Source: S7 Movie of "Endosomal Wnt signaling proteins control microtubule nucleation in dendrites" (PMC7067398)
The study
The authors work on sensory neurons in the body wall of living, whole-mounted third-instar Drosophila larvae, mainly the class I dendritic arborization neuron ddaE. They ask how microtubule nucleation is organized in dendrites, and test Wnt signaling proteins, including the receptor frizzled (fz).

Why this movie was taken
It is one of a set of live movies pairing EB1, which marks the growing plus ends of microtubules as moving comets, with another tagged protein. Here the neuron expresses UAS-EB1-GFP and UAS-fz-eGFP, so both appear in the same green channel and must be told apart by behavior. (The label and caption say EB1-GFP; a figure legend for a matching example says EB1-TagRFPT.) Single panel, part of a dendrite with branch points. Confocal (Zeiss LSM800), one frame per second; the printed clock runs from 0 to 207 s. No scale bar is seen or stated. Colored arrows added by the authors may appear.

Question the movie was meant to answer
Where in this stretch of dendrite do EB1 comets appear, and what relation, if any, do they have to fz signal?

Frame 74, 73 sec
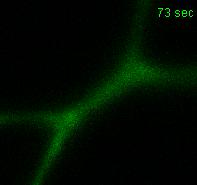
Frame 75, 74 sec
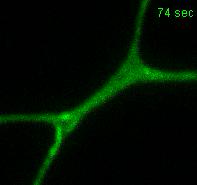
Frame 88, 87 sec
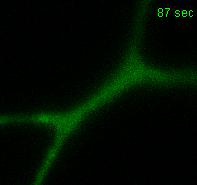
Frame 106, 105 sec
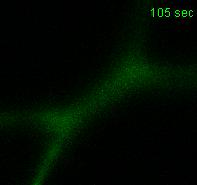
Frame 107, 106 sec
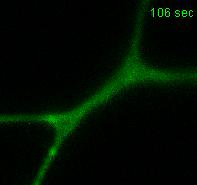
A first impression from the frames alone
Frizzled-like puncta may move forward a few seconds after a comet leaves them in the same direction. Seen: an accumulation leaves the descending-process punctum at 54-61 s, and that punctum shifts toward the lower fork at 61-66 s. A comet leaves the shaft punctum at 179-181 s, and that punctum runs along the same path into the upper fork at 190-194 s. The shaft punctum also begins to creep by about 171 s, after another comet has passed it. Known: motors need a microtubule track of the right polarity. Inference: a Frizzled vesicle might move on a track just laid down or extended from it, so nucleation would also decide where the nucleation site goes next. The notes treat comet launch and vesicle motion as separate events. There are only a few cases, and the shaft punctum was already creeping when its comet left.

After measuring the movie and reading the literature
Frizzled spot moves both ways, not comet-led
In one fly dendrite, two of six growing microtubule tips leaving or passing a Frizzled-like spot were followed by a lasting forward step of that spot, but the spots also moved backward or without a tip before them, so no link is shown.

The tests that matter most, two-colour imaging and motor or nucleation loss, cannot be run on this movie. The timing test that can be run came out against a regular link.

Frizzled sits on endosomes that can seed microtubules at dendrite branch points. The first reader asked whether such an endosome then travels along the microtubule it has just made.

Both quoted events are in the pixels. A comet leaves the descending-process punctum at 52-53 s, and that punctum steps about 10 px forward at 60-66 s. A comet leaves the shaft punctum at 179-180 s. The punctum waits about 6 s, then runs into the upper fork, fastest at 191-194 s.

The full kymograph changes their meaning. A second bright punctum at the lower fork runs up the shaft at 55-62 s. It starts before the comet behind has reached it and goes faster (6.9 against 4.3 px/s). It then reverses, shuttles in the left branch, and returns up the shaft from about 106 s; it is probably the later "shaft punctum". Before the 179 s launch it was already moving forward. The first case may not be a launch, since a streak from below would arrive at the same moment.

Counted over the movie, 2 of 6 comet events were followed by a lasting forward step. A third, at 143 s, was followed by about 7 px forward that was then undone. Seven of 10 forward episodes had no comet at that punctum in the 15 s before, and there were 5 backward episodes. Displacement after comets was reached by 14-43% of time-shifted controls; without the two quoted events, 64-85%. Adding a 5 px step after the other four events brought this to 1%, so the test can see a regular effect. It cannot exclude a rare one.

In 0 of 3 usable other movies did the puncta follow. In S11 the arr punctum made a brief move the comets' way, returned, and left the other way. In S6 and S14 puncta stayed within a few px.

The likeliest account is ordinary two-way vesicle transport where most comets run one way. Vesicle identity, motors and cause are untested.

The paper prints the second event (Fig 6D) and marks only the comet. Its text, and stills in Fig 6A, describe an endosome pulled along by its new microtubule in another cell, which counts against a flat denial. The track-making idea was published for RAB-11 endosomes in worm growth cones. The finding scores low: true events, an unsupported link, a known hypothesis.

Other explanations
1. The new microtubule serves as a track for a later run (about 12%). For: 2 of 6 events, delays about 8 and 5-6 s; published model in worm. Against: 4 of 6 without a lasting step, motion before launch, reversals, S11 leaving the opposite way.
2. The punctum is attached to the growing microtubule and pulled (about 5%). For: the source paper says so for Fig 6A/S4. Against here: in case 2 the punctum holds still for about 6 s as the comet leaves, then outruns it.
3. Shared polarity (part of the best explanation): most comets and the net drift run toward the upper fork, so same-direction pairs are expected. It predicts a direction match without a timing match, as found.
4. Focus or stage artefact (under 3%): registration corrected, other structures stay fixed while the punctum moves. Single positions near 47-49, 73-74, 102-105 and 135-136 s are uncertain.
5. Some "comets" are small vesicles or the reverse (about 5%). One colour cannot settle this, and it weakens every pairing.

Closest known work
Nearest: PMC7375809 (opened; eLife 2020, C. elegans PVD). Gamma-TuRC on RAB-11 endosomes builds plus-end-out microtubules "which serve as tracks for the next bouts of kinesin-1-mediated endosome movements". Endosomes move on paused or stable, not growing, microtubules; distance correlates with pause time; kinesin-1 is required. Same: the whole proposed idea. Differs: worm growth cone and RAB-11, not fly branch point and Fz. Left as new: only the possible setting (Fz puncta, mature fly dendrite), not shown here.
PMC7067398 (source, opened): endosome pulled along by a new microtubule; no delay or run analysis.
PMC11703082 (opened; 2025): Wnt markers moving together with Rab5 in some cases, and "mobile Wnt signaling puncta" emitting microtubules; no comet-to-run timing in the passages read.
PMC5411814 (not opened, abstract): KIF1A and cargo move into spines during transient microtubule polymerization; no nucleation at the cargo.
PMC10662051 (not opened, abstract): vesicles with opposite motors show runs, pauses and reversals without regulators.

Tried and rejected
First kymograph path was about 13 px off the dendrite; refitted. Tracks and events were chosen by hand from the kymographs, not blind. The time-shift test covers six events and assumes the joined track is one object; it excludes a regular step of about 5 px, not a rare one. S10 tracking failed (signal near zero after about 60 s), and the third S13 seed jumped to its brighter neighbour; both left out. Absolute speeds not given: S7 has no bar, and for S11 the movie bar and the Fig 6E bar imply different pixel sizes. Cannot be run here: two-colour EB1 and Fz/Rab5 imaging, kinesin or dynein loss, reduced nucleation. S4 was not opened (limit of five), so the one published positive example was seen only as stills.

